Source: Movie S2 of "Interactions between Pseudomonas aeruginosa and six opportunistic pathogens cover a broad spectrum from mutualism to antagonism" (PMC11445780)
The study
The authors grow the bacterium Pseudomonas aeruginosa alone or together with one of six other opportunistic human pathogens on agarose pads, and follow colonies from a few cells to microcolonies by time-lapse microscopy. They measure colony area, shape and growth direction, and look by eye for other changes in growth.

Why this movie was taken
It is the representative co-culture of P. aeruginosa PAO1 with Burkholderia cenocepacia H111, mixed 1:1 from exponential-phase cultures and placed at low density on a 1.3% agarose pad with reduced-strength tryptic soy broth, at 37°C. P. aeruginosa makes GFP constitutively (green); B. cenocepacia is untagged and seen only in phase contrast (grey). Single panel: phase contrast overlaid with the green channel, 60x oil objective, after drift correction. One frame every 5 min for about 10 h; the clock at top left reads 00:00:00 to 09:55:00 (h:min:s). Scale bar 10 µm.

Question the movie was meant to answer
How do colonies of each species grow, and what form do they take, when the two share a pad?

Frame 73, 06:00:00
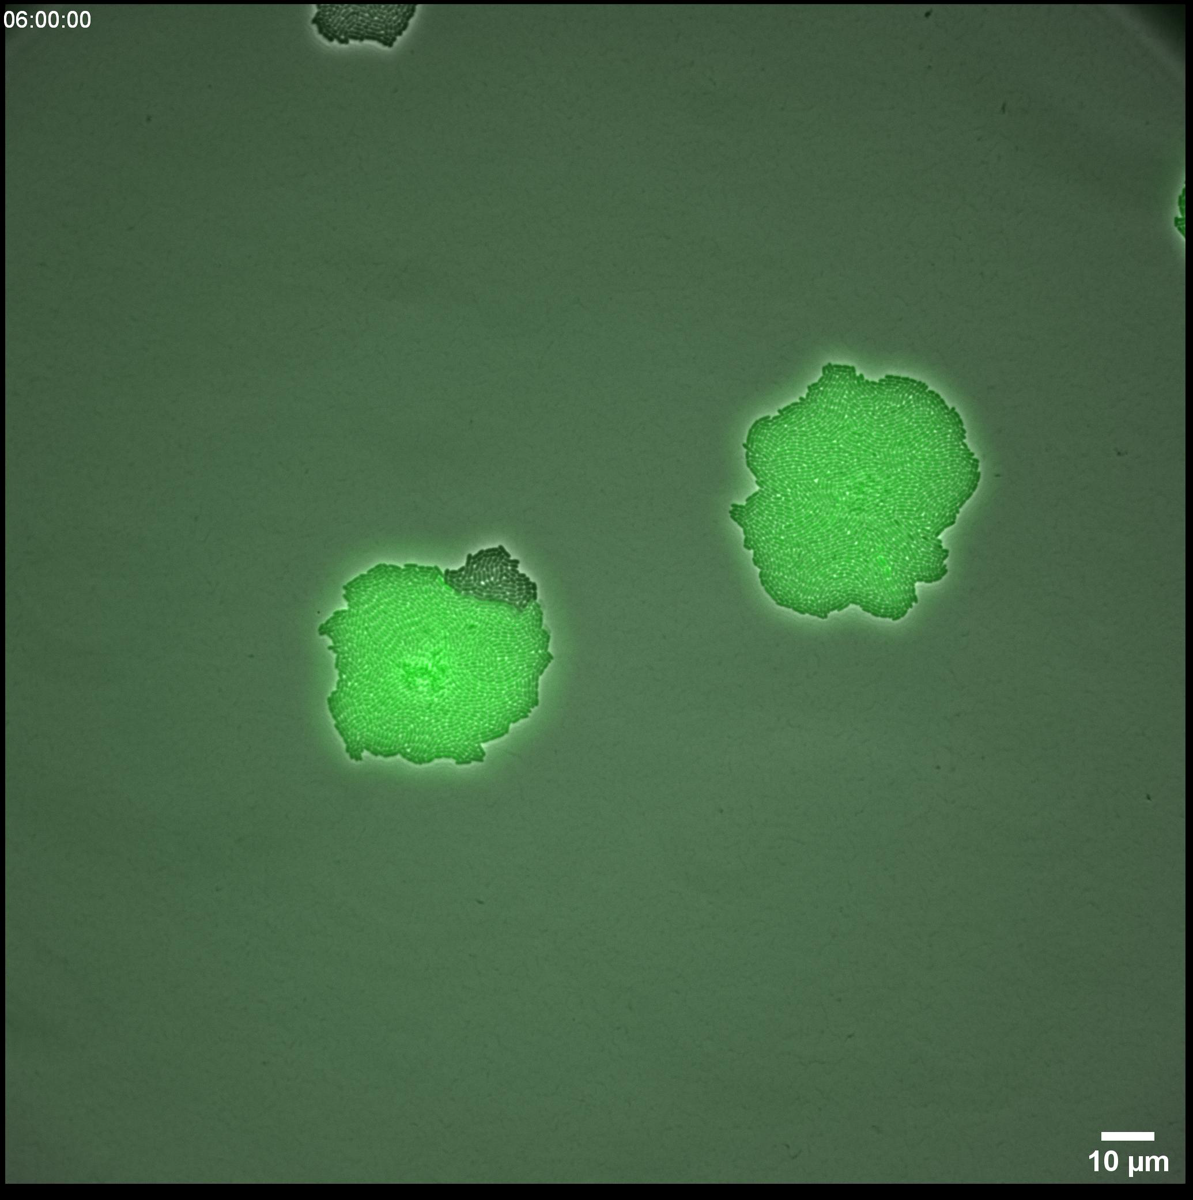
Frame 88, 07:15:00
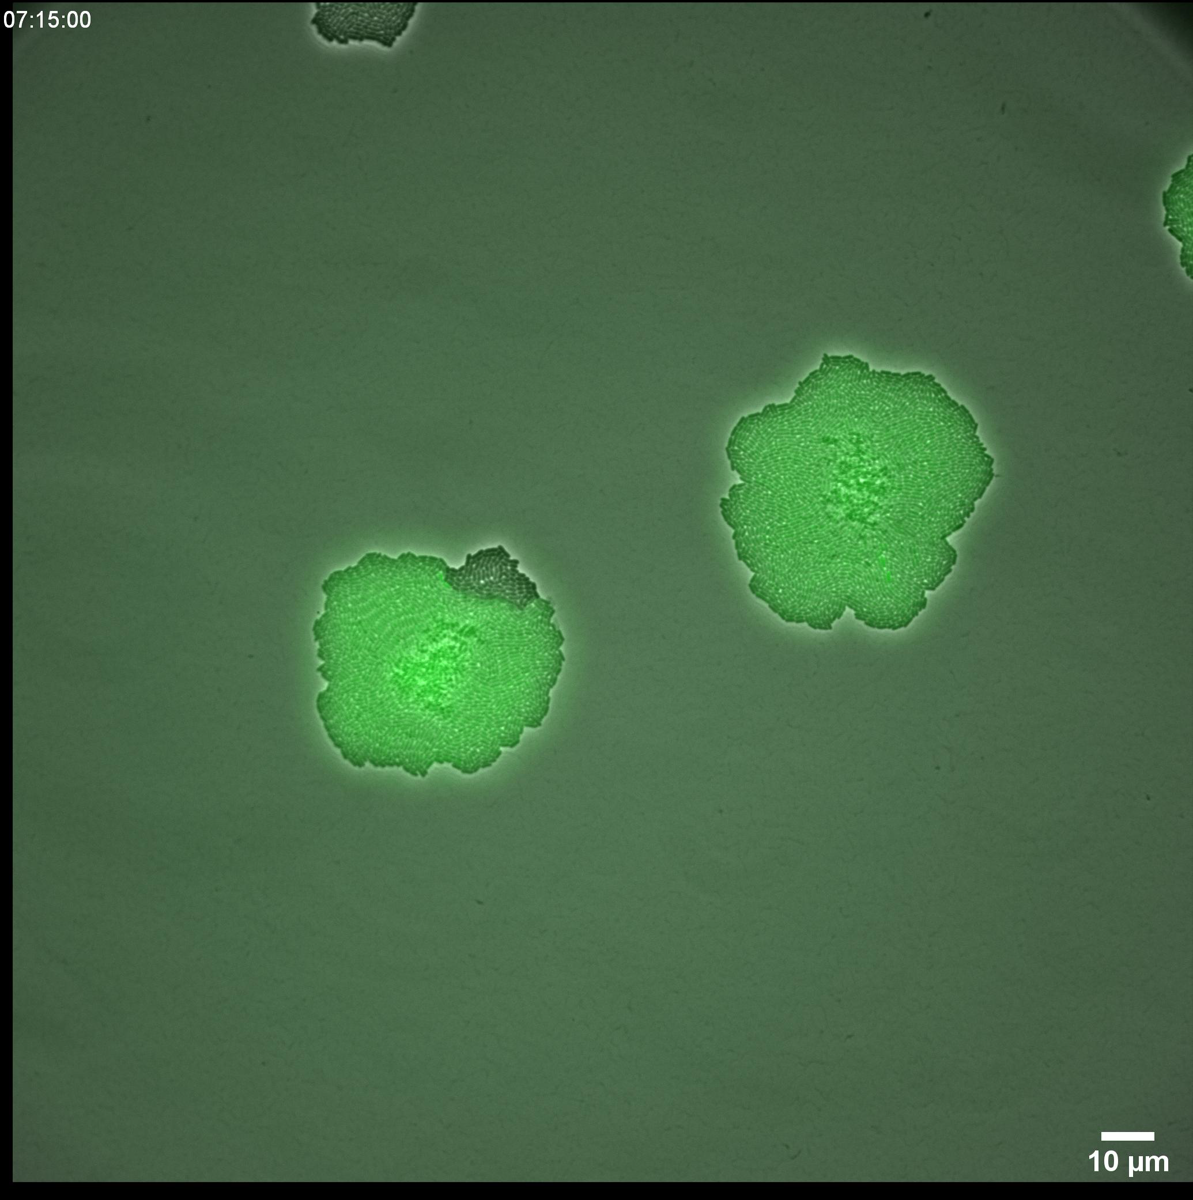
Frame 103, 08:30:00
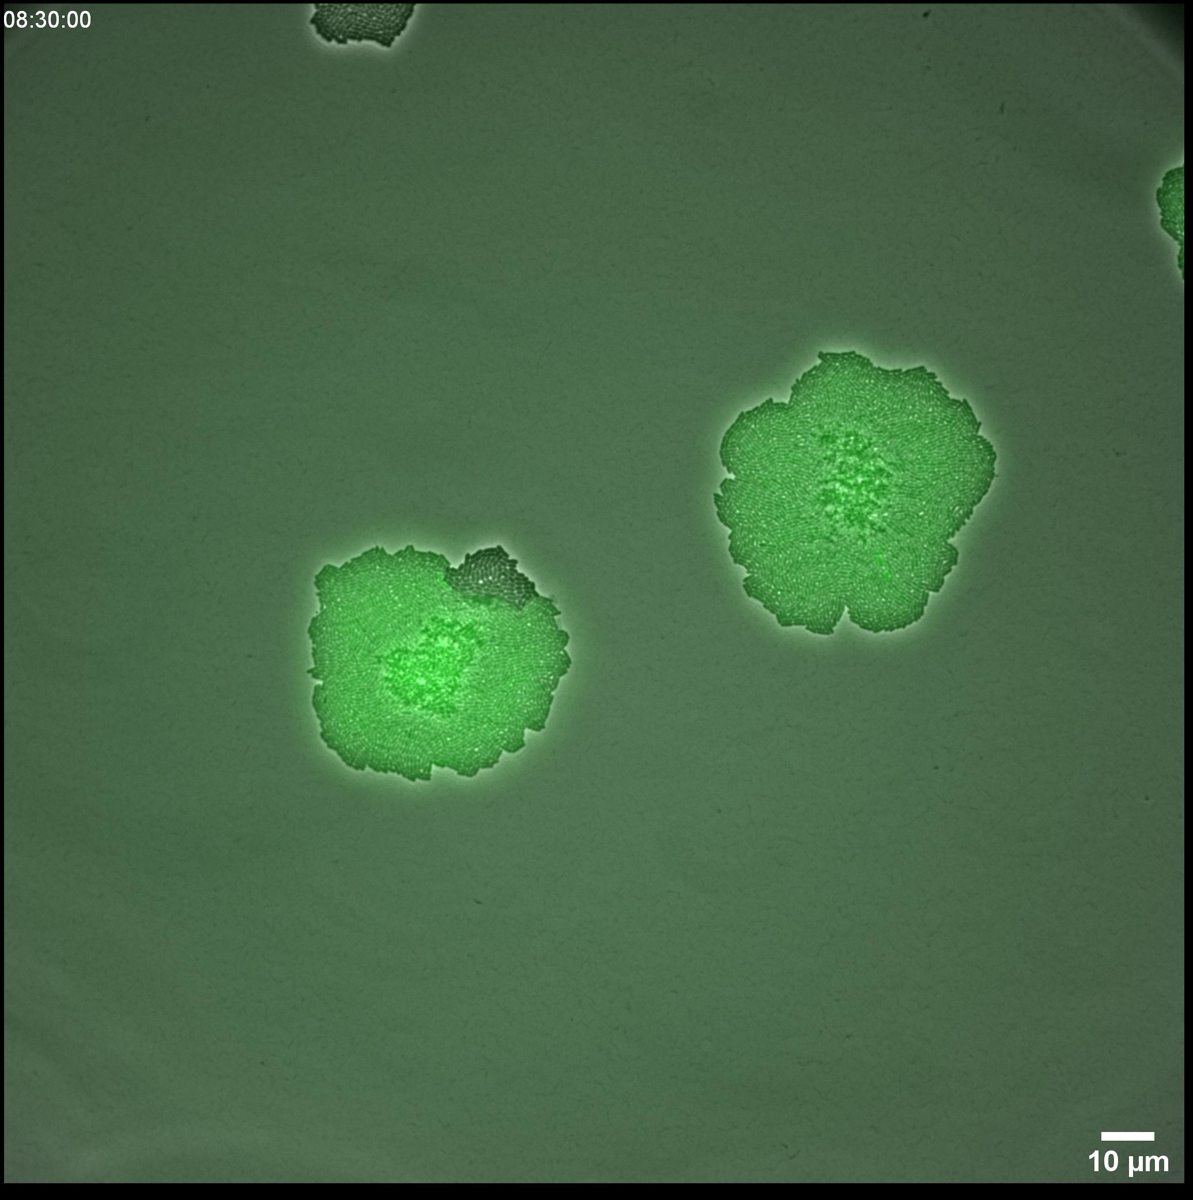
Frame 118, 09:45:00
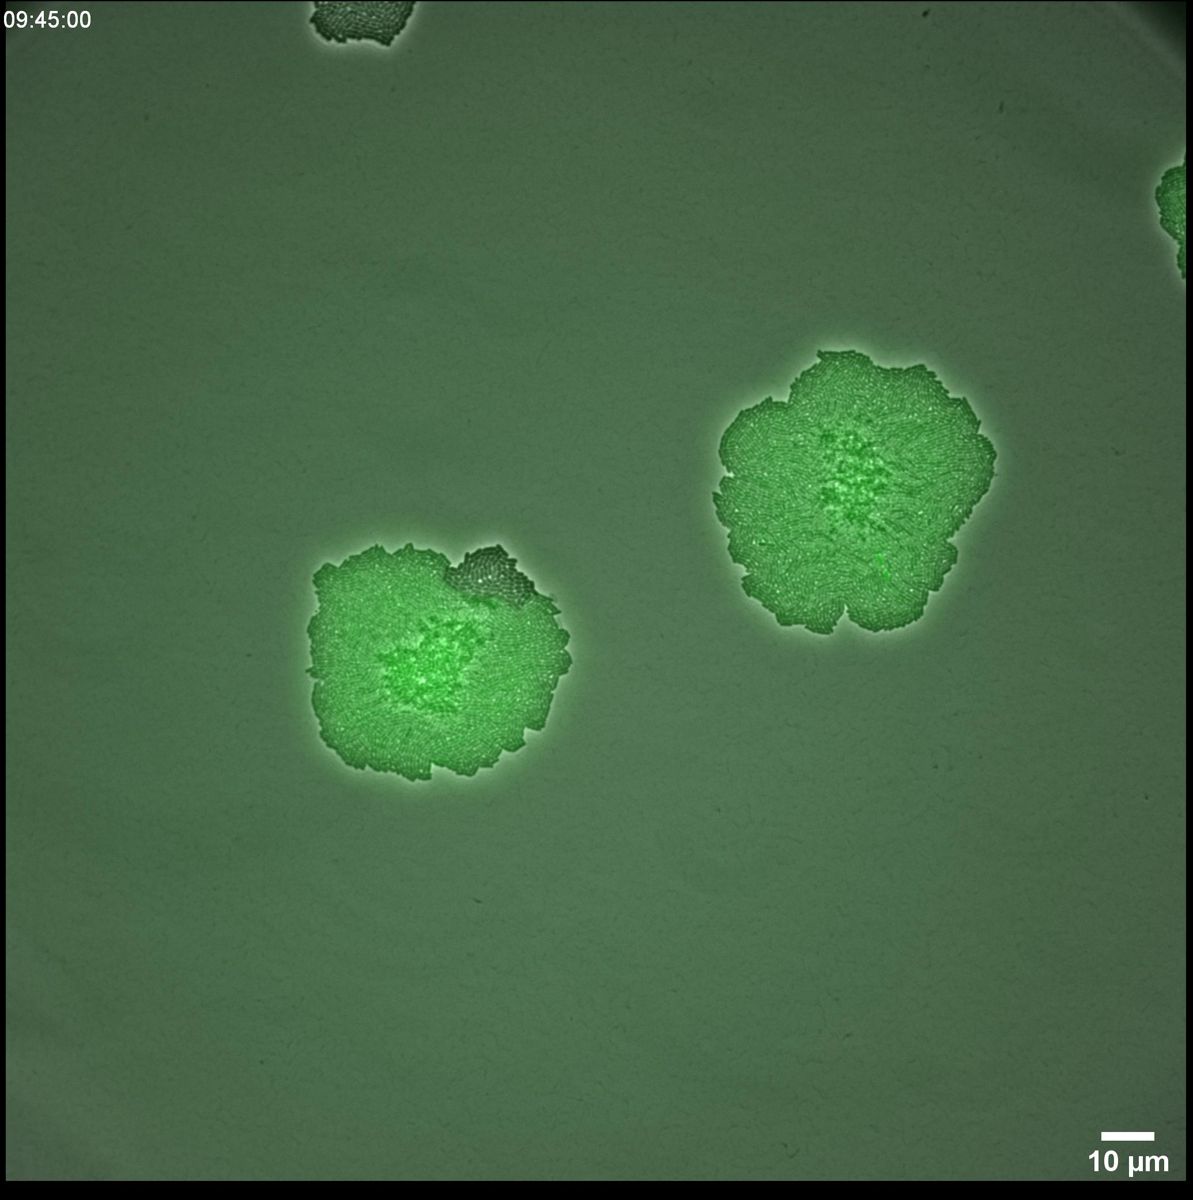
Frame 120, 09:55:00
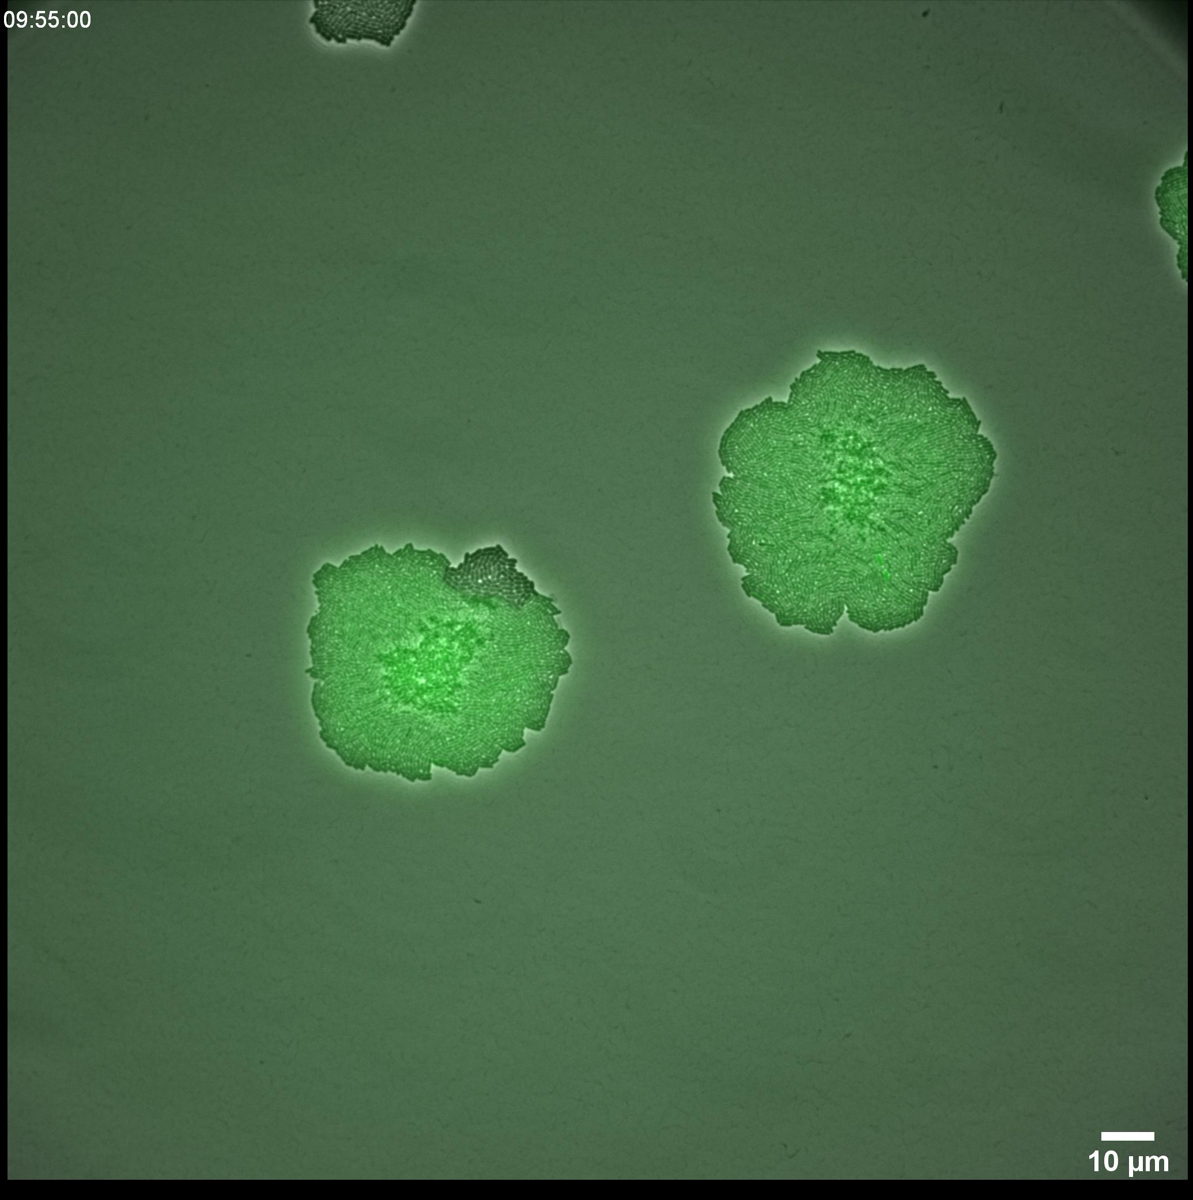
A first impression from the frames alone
A second disordered, dark patch forms in P. aeruginosa exactly along the species boundary after both colonies have nearly stopped spreading. Seen: from about 07:15 to 07:40 the rods along the middle of the contact darken and lose sharp outlines, and the patch then spreads along the boundary. It is separate from the bright central patch and is darker, so it may be a different process. The distant colony shows no comparable rim patch. Inference: P. aeruginosa may be tipping up against an immobile wall, one species may be sliding over or under the other, or contact-delivered toxins may be damaging P. aeruginosa and lowering its GFP. Both species carry secretion systems able to injure neighbours. Its lateness, almost four hours after first contact, argues against simple rapid killing.

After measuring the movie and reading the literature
Dark patch where two bacterial colonies press together
At the one border in this movie between a spreading Pseudomonas colony and a small non-growing Burkholderia colony, a patch of a few cell areas turns dark and blurred late on without local loss of Pseudomonas fluorescence, which fits cells being squeezed out of the single layer better than killing, though neither cause was tested.

The cause of this patch cannot be tested here: there is no z-stack, damage dye, mutant or inert wall, and no Pseudomonas-Pseudomonas contact to compare. What follows separates what is seen from what is inferred.

Seen. The Pseudomonas colony meets a small Burkholderia colony at about 03:30 and spreads around it. At this single contact (1 of 1), with frames registered on the Burkholderia cap, phase brightness in a fixed mid-contact area drops from 77 (frame 80) to 51 (frame 104) and stays low, half-way at about 07:40, while flanking Pseudomonas hardly changes. Rod texture is lost. The patch lies on the GFP-positive side, and the distant colony has no such rim patch.

Three parts of the first description need correcting. The patch is tiny, 3 to 5 square micrometres. It is not wholly new: a dark seam marks the border from about 05:25, and the area was already nearly as dark then as at 07:15. It is not darker than ordinary second layers: the distant colony's centre is darker.

The dark look is in phase. Absolute GFP falls with the colony, but relative to Pseudomonas just behind it and to the cap it climbs from 0.46 to 0.78. Blocky colour compression and a border shift of 0.6-0.8 um contribute, so this shows only that there is no local GFP loss. The authors saw no clear lysis. Killing is therefore unlikely, but non-lytic damage is not excluded.

Inferred. Cells held against a non-growing neighbour may tip up or form a local second layer, while Pseudomonas still gains 5% in area over frames 88-104. Against this, expansion is already slowing, and the patch lacks the bright GFP of central layers. Sliding at the seam cannot be separated from it.

Other movies. Similar dark patches form at 1 of 2 A. baumannii contacts in S1, in an unregistered measure. S4 has a different, GFP-bright band beside an expanding neighbour; S3 and S6 show no equivalent, and S5 was not properly tested. Contact alone is not enough.

Print. The source paper reports more Pseudomonas double layers with these two partners but defines them as discs around the centre, and Fig. 3A does not reveal the border patch. In E. coli, escape into a second layer starts near the centre. What remains new is a rim site at a species border: a modest case of a known kind, seen at one Burkholderia contact, with its cause open.

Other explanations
1) One species sliding over or under the other at the seam, about 20%. For: GFP line moves 0.6-0.8 um into the cap; old seam. Against: cap rods stay visible and cap texture SD holds at 10-13 after frame 68. Not separable from the best reading without z.
2) Contact toxins or damage to P. aeruginosa, about 10%. For: B. cenocepacia has a type VI system used in competition (PMC6612558, abstract). Against: no relative GFP loss, about four hours' delay, authors saw no clear lysis. Damage without lysis or GFP loss is not excluded.
3) Spread of the central double layer to the border, about 7%. For: the bright strip between them strengthens after frame 92. Against: the patch starts at the seam with near-normal rods between it and the centre.
4) Focus, drift or compression artefact, about 3%. Against: registered, gradual, persistent, flanks steady.

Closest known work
PMC11445780 (opened, source): same experiment; reports and quantifies double layers defined as central, not at the species border.
PMC4208374 (opened by passages), nearest outside paper: E. coli microcolonies under agarose. Same: growing rods confined to a plane escape into a second layer through mechanical stress. Differs: one species, and invasion always near the centre (relative distance about 0.2). Left as new: a second site at the rim, at a border with another species, in 1 of 1 B. cenocepacia contact.
PMC12106844 (abstract only): verticalization of interior E. coli cells by mechanical constraint.
PMC6612558 (abstract only): B. cenocepacia type VI secretion in competition.
PMC13595988 (abstract only): colliding Stutzerimonas and E. coli colonies, about plasmid transfer.

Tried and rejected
Global focus or exposure change (flanks steady). GFP loss specific to the patch. Unusual darkness (matched or exceeded by central patches). The first colony segmentation merged with background, so its colony areas and interior columns in a check are discarded and redone from GFP; only the cap column is kept. A check failed on a missing module. The B. cenocepacia colony at the top edge touches no P. aeruginosa in view.

